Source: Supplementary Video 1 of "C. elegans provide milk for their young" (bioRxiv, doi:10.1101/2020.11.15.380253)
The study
C. elegans hermaphrodites make a limited stock of their own sperm, and egg laying stops by around day 3 of adulthood when it runs out, yet they go on producing yolk. The authors ask what becomes of this late yolk, whether it has any function, and whether insulin/IGF-1 signalling affects it.

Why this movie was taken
It is part of the initial description of yolk in mothers after self-sperm depletion. It shows one live day-4 adult hermaphrodite expressing VIT-2::GFP, a yolk protein (vitellogenin) tagged with GFP. Green is the GFP channel, overlaid on a grey transmitted-light image; some green may be gut autofluorescence rather than tagged yolk. Single panel, most of the body length in view. 133 frames; no clock is printed and the frame interval and total duration are not given in the text available. Scale bar 50 µm.

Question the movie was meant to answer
Where is the tagged yolk protein in and around the animal, and does its distribution change during the recording, and if so where and how?

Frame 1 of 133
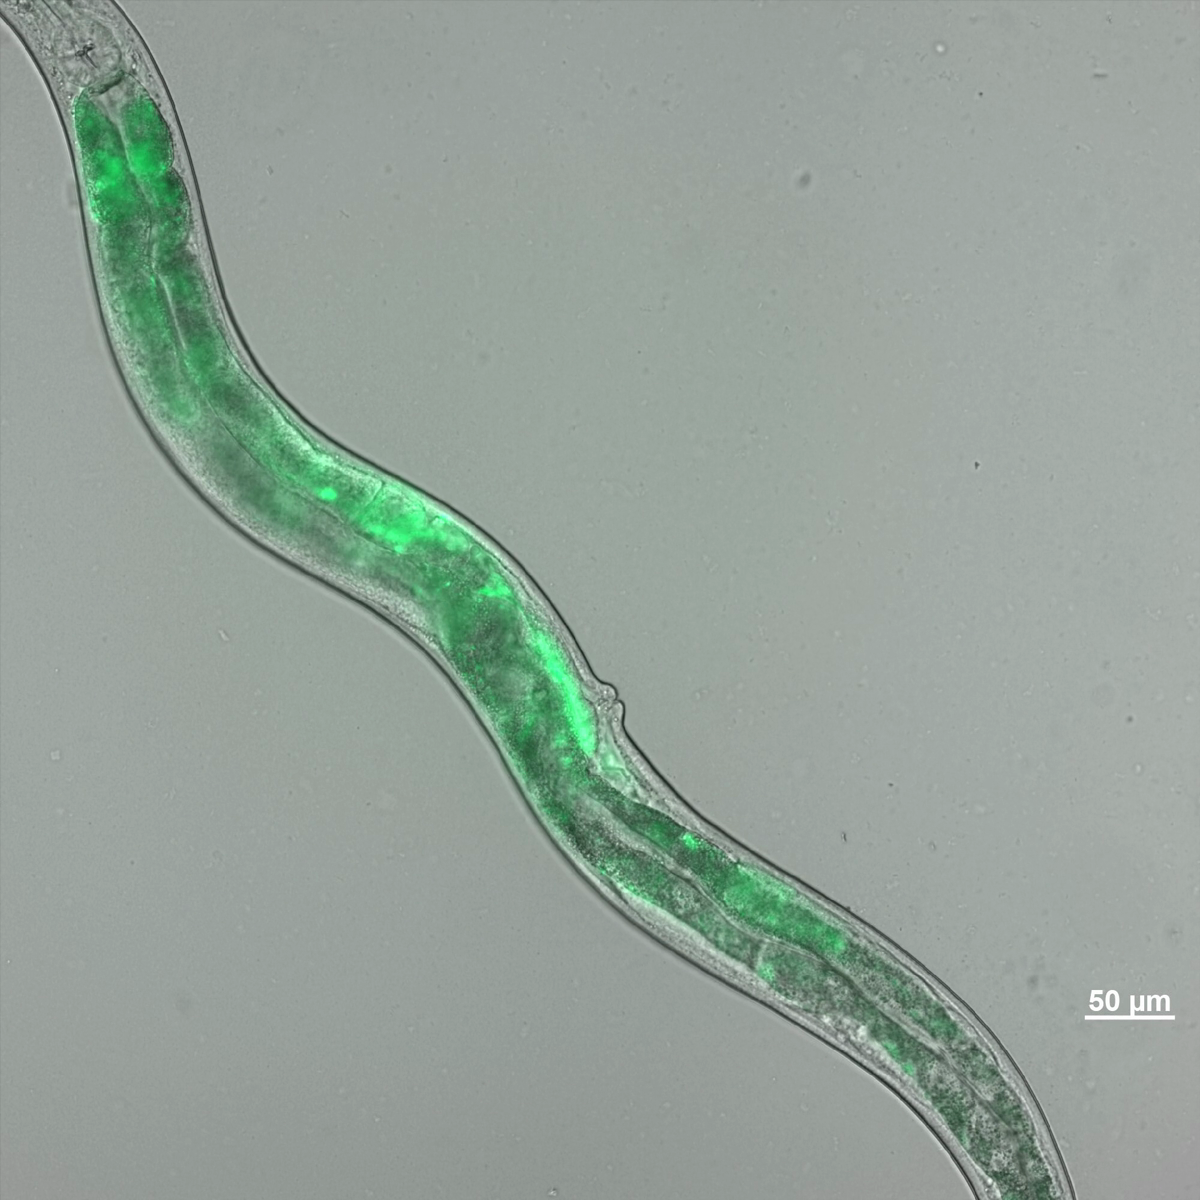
The intestine is this animal's yolk factory. Its cells make vitellogenins, including the tagged VIT-2, and secrete them into the body cavity; from there the yolk crosses the gonad sheath, and growing oocytes take it up through the receptor RME-2. Normally it leaves the mother inside fertilised eggs, passing through spermatheca, uterus and vulva. By day 4 self-sperm have run out, so supply continues while that exit has largely closed, and the movie asks where the surplus goes.

Here, signal runs along the gut from just behind the pharyngeal bulb, strongest in the most anterior intestinal cells, though part of this may be autofluorescence. Anterior to the vulva, bright blocks separated by fine boundaries are probably yolk-loaded proximal oocytes, and irregular bright patches lie between them and the vulva. The most striking pool is a smooth, elongated band beside the vulva, brighter than the adjacent gut. Its shape and position suggest free yolk in the uterine lumen, but a single focal plane cannot exclude yolk in the body cavity. I see no row of shelled embryos in the uterus, which fits sperm depletion. The vulval lips protrude slightly, and no VIT-2::GFP is visible outside the animal, so at this moment the tagged yolk is retained.

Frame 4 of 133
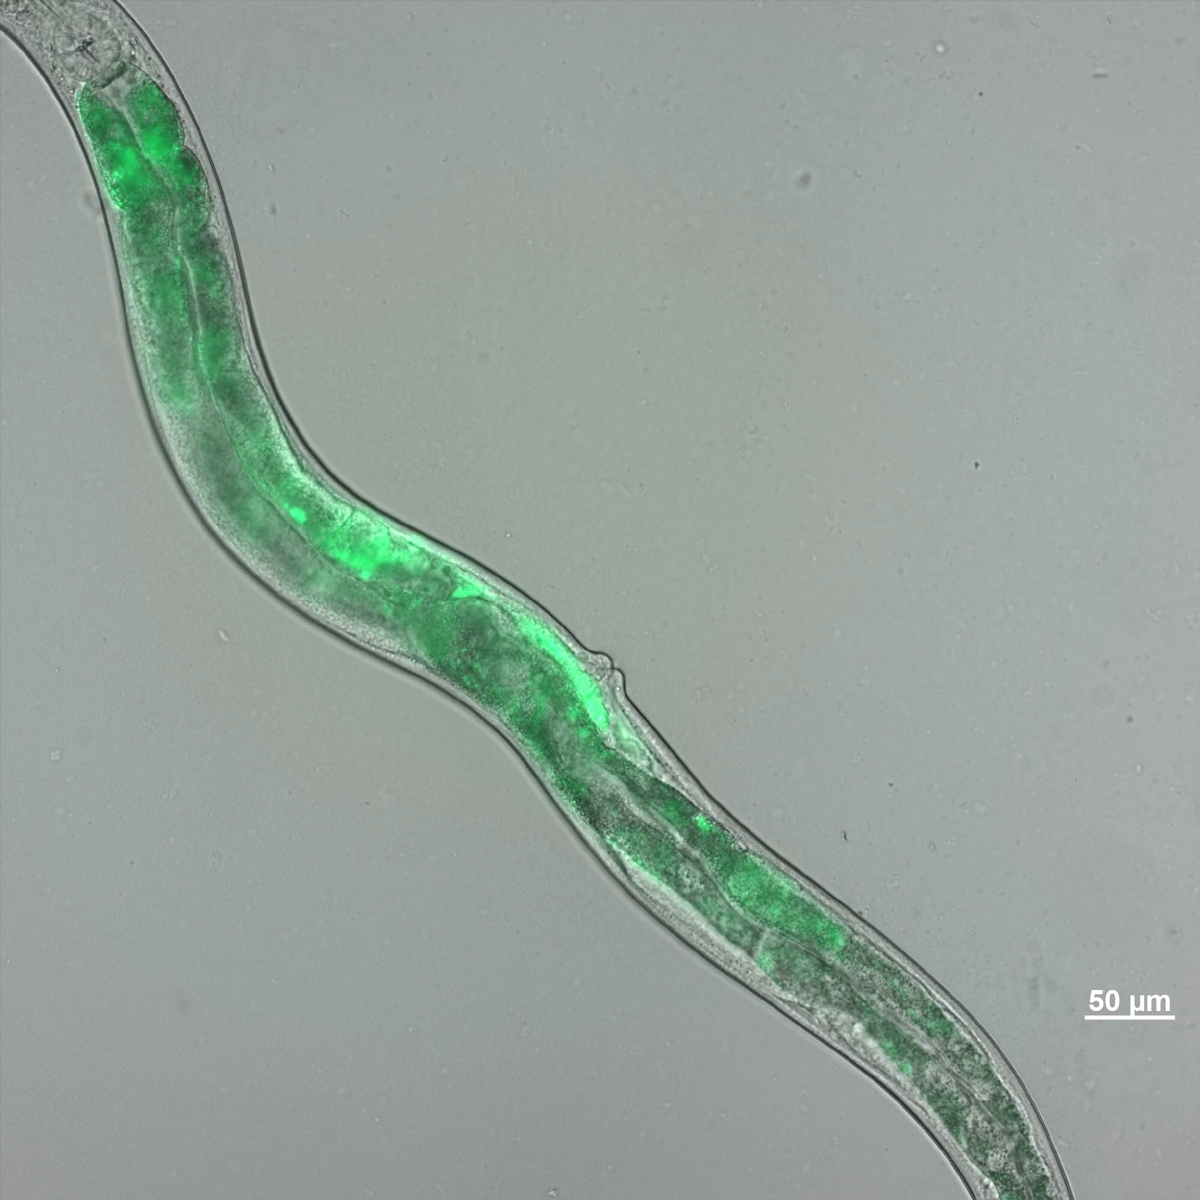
The mother is moving without releasing yolk. Her body-wall muscles deepen and shift the bends in the anterior and middle body while the region behind the vulva stays nearly still, so the internal organs are carried along and flexed. The VIT-2::GFP pool beside the vulva curves with the body but keeps its brightness and its position relative to the vulval lips, and none appears outside. The small patch just anterior to it sharpens into a wedge, probably because bending deforms soft or fluid material wedged between organs, though a slight change in focal plane could do the same.

Movement alone therefore does not expel this pool. In egg laying, known from other work, release needs the vulval muscles to open the vulva and the uterine muscles to squeeze; here the lips look unchanged, so I see no sign of that opening yet.

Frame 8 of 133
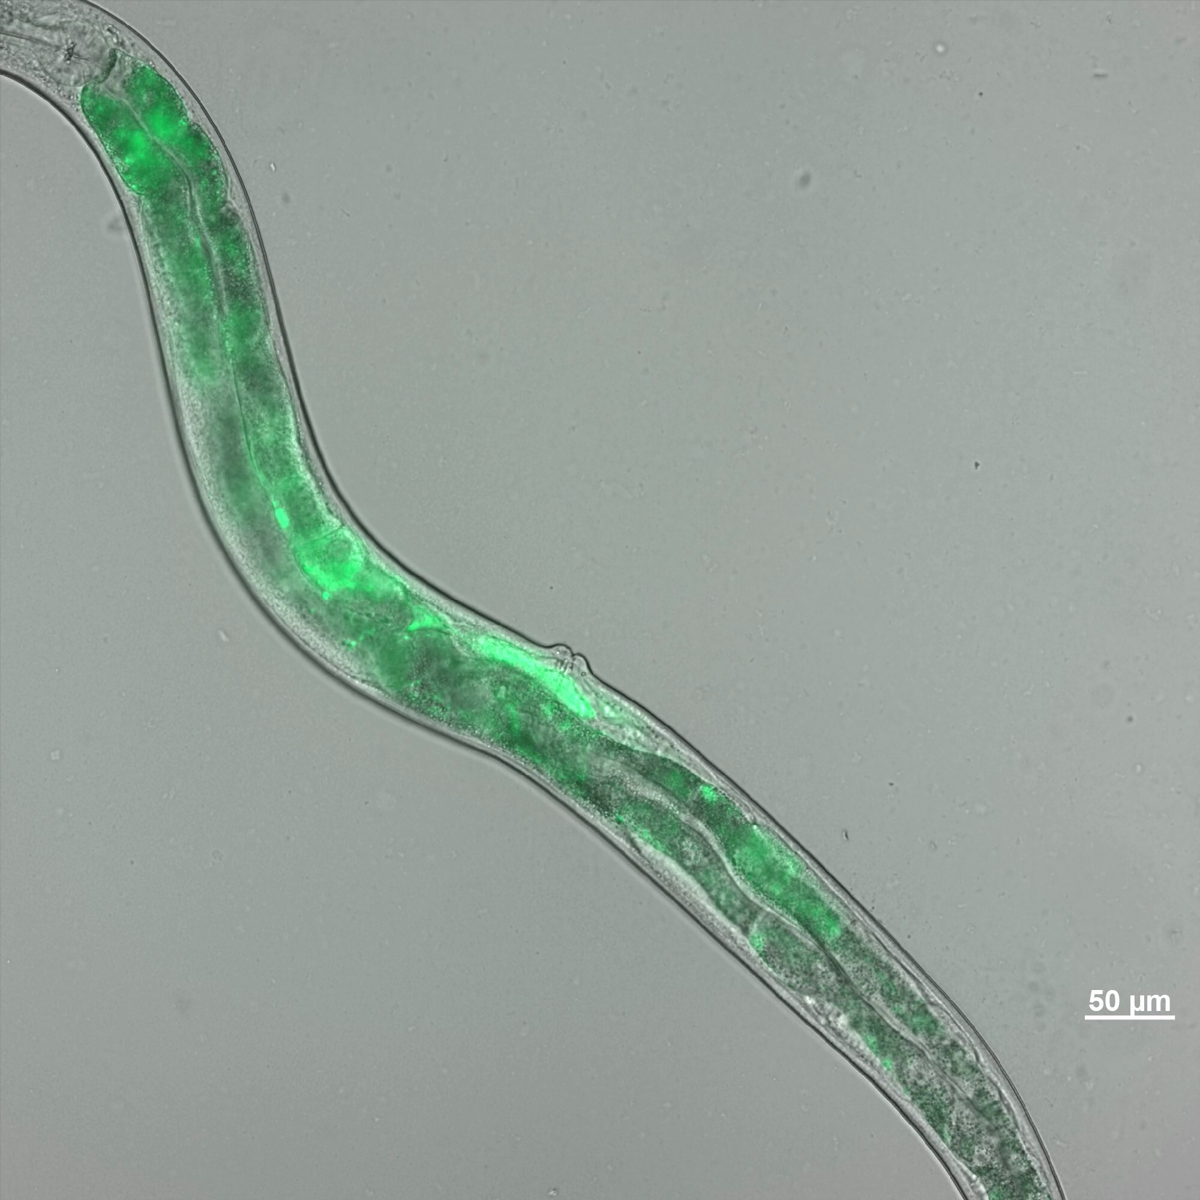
The mother keeps bending without expelling yolk. Her body-wall muscles tighten the bend in front of the vulva while the vulval region straightens, and the VIT-2::GFP pool beside it changes from a curved band to a straighter, slightly broader one. It keeps its brightness, and no signal crosses the lips or appears outside. The two lips now show more distinctly in profile, but that comes with the change in posture, and I see no open passage between them.

Farther forward, a small bright deposit between the gut and the probable oocytes is drawn from an oval into a streak as the bend tightens. Such yielding suggests soft or fluid yolk squeezed between organs, probably in the body cavity, though slight tissue rotation could contribute. The neighbouring bright block looks rounder but keeps its boundaries, as expected of an intact oocyte. So the yolk is deformed in place, with no clear transfer between compartments.

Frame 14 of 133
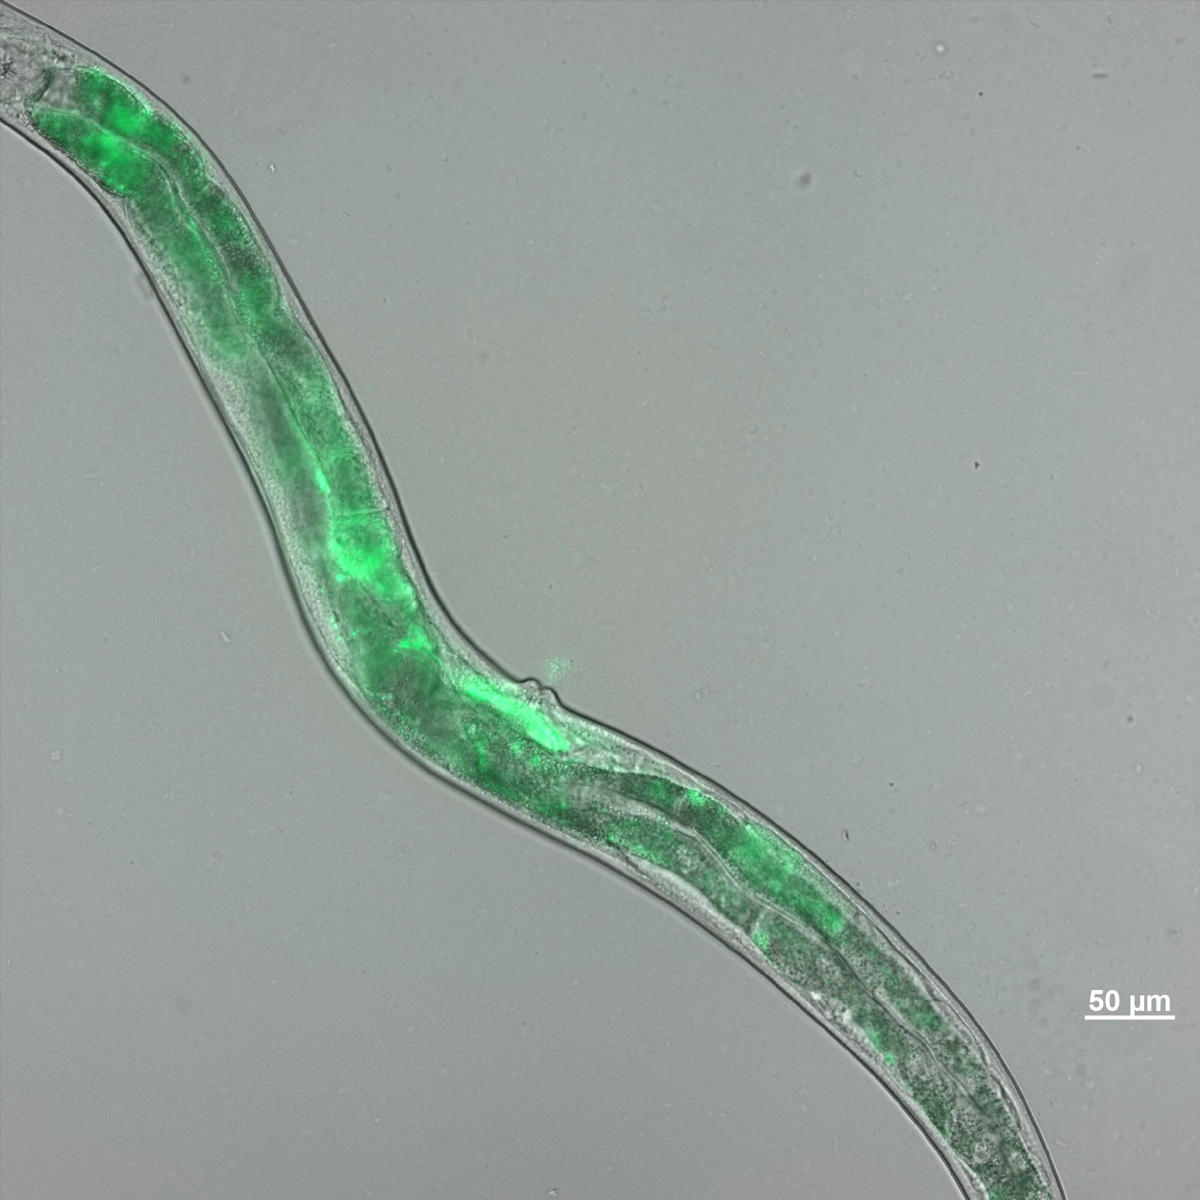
The mother now vents a little yolk through her vulva. A small grainy puff appears against the lips at frame 12, carries VIT-2::GFP signal by the next frame, then drifts off as a loose, fading cloud. It has no shell or smooth outline, so this is free fluid or particulate material, not an egg. Gut contents would leave by the anus, so the tagged protein most likely came from the uterus. That strengthens the uterine reading of the adjoining pool over the body-cavity one, although no stream linking pool to puff is caught.

The pool stays as bright and nearly as large, so only a small fraction left. The puff emerges just as the tailward body wave turns the vulva from a dorsal into a ventral bend, when that bend is still shallow. In egg laying, known from other work, the vulval muscle activity that expels eggs also begins early in this turn, before the adjacent body wall is fully contracted (PMC5142809). A brief vulval muscle contraction at this phase is therefore a likely gate, with ventral body-wall squeeze perhaps helping, but the opening itself is not resolved. The oocyte-like block farther forward keeps its boundaries.

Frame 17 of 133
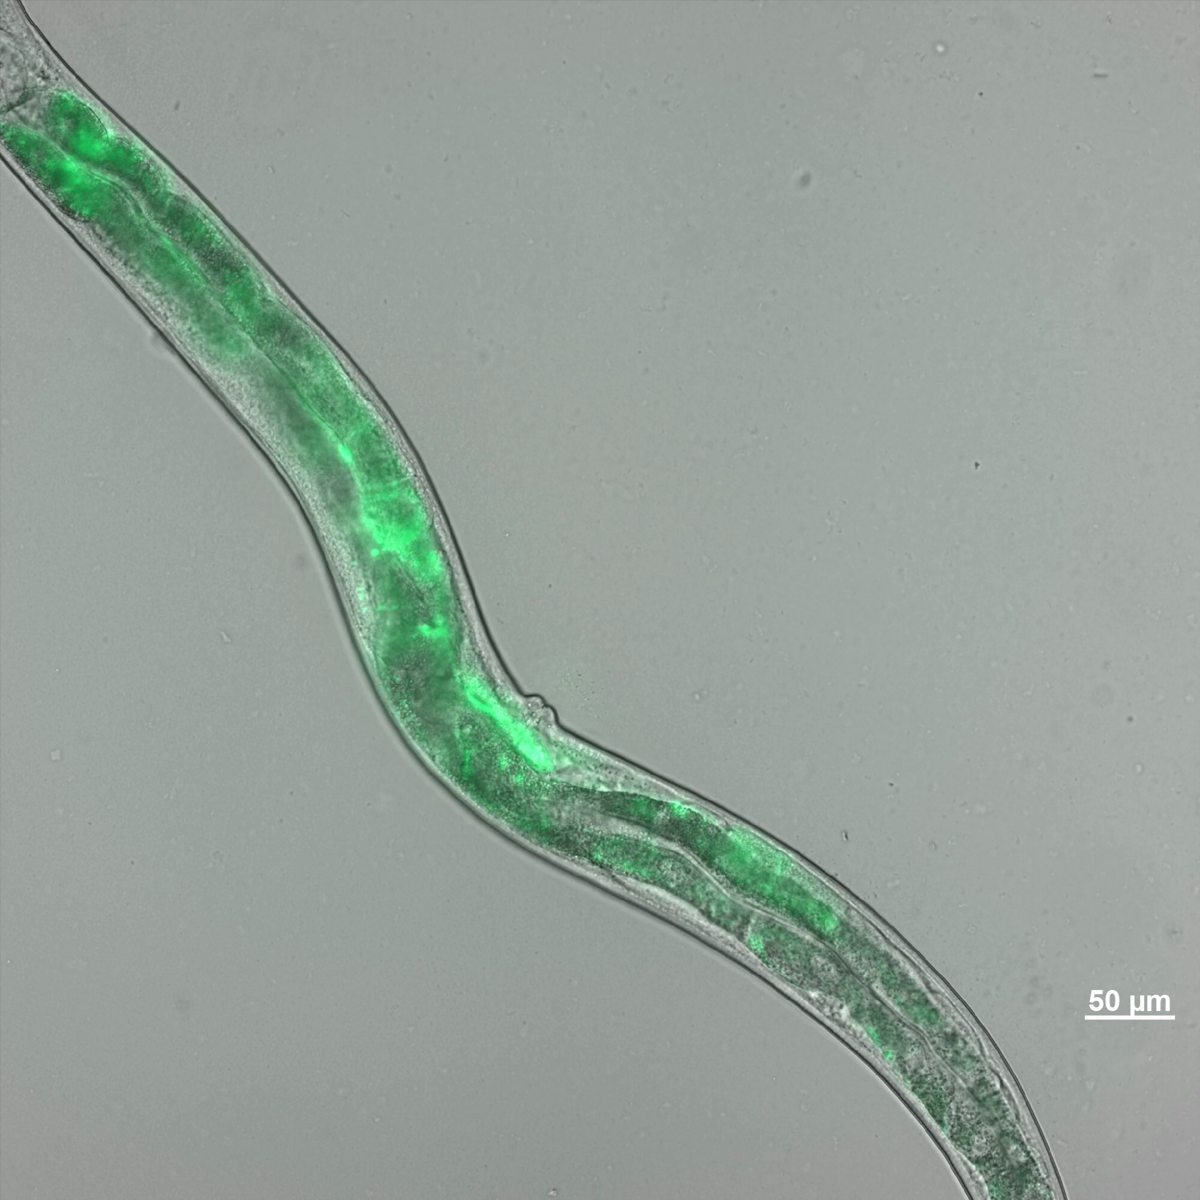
The mother's brief venting has stopped, and the released yolk is dispersing. Outside the vulva, the VIT-2::GFP cloud loosens into sparse grains and is almost gone by this frame, with no fresh puff behind it. Material that scatters this readily is probably a suspension of fine yolk particles rather than a cohesive mass, though some may simply have drifted out of focus.

The ventral bend at the vulva goes on deepening to its sharpest in this interval, yet nothing more emerges. The puff came while that bend was only beginning, so the strength of the body-wall squeeze does not set the moment of release. A brief opening by the vulval muscles, perhaps with uterine contraction, is the likelier gate, although neither is resolved here.

Most of the internal pool remains bright beside the closed-looking lips. Its anterior part narrows and shows a fine dark cleft, while the small deposit ahead of it becomes more compact, probably from folding or tilting of the tissue as the front of the body swings, not from yolk loss.

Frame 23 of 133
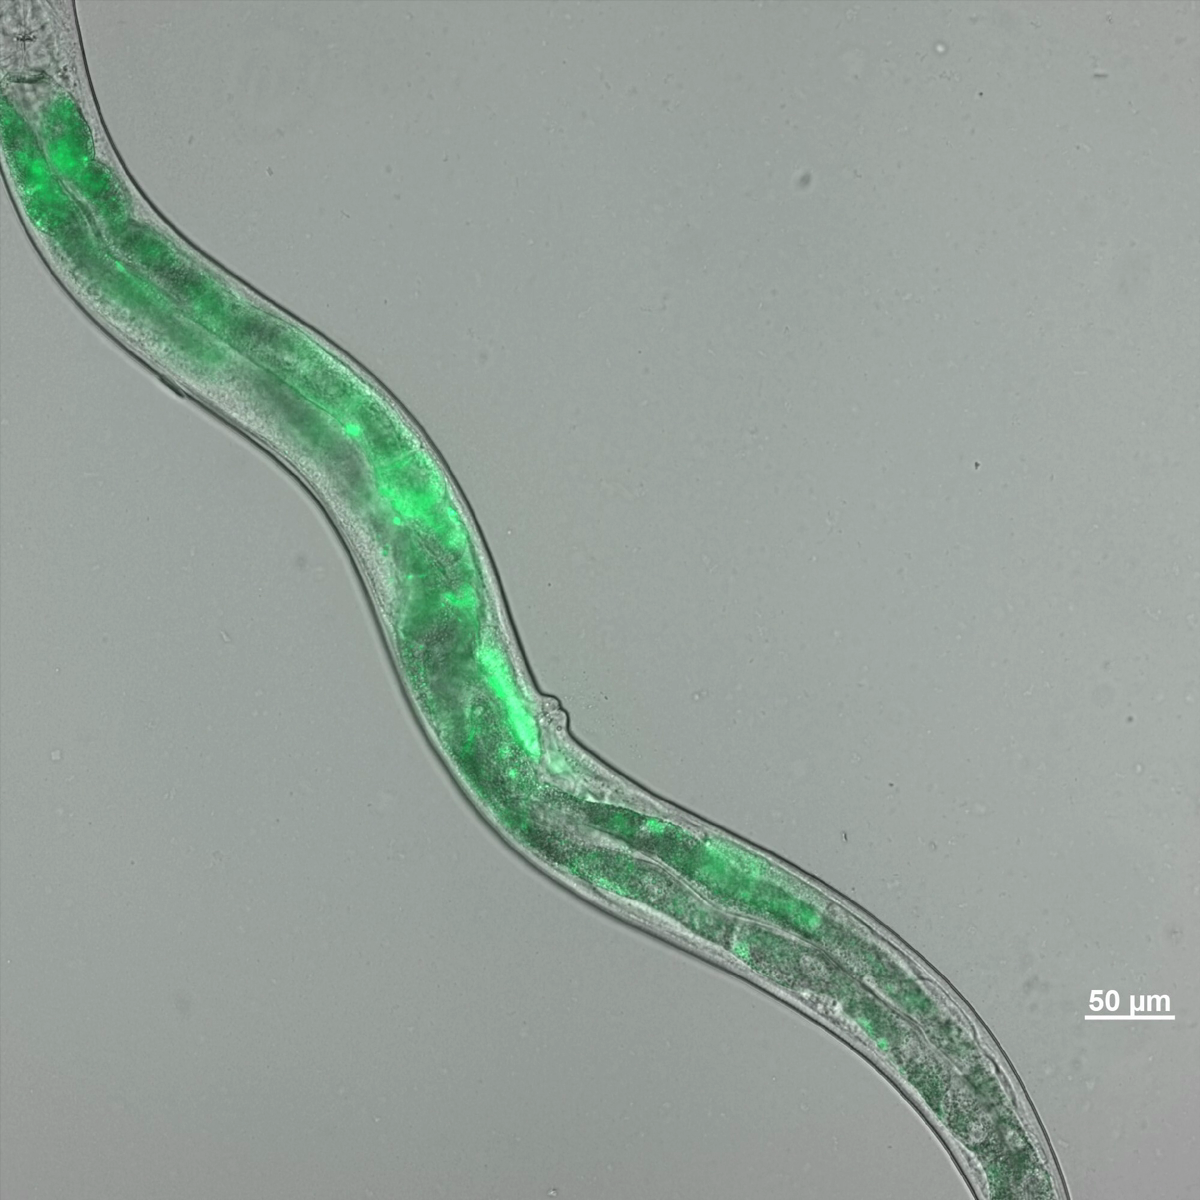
The mother is holding her remaining yolk in a quiet phase after venting. Her body-wall muscles deepen the bend in the anterior body, with dorsal muscles shortening opposite the ventral side, while the sharp ventral bend at the vulva relaxes slightly. Most of this happens in the first half of the interval, after which she is nearly still.

Through both phases the VIT-2::GFP pool stays bright beside the vulval lips and none appears outside. The fine cleft in its anterior part is lost as the vulval bend opens, leaving a smooth, tapered band, which supports folding or tilting over yolk loss. Farther forward, the streak-like deposit beside the gut rounds into a compact spot, again a reversible shape change, as expected of soft yolk, though tissue rotation remains possible.

Between the oocyte-like block and the uterine region, a finely ridged tissue comes into view. Its position suits the folded spermatheca, but that is a guess; no yolk is seen moving through it.

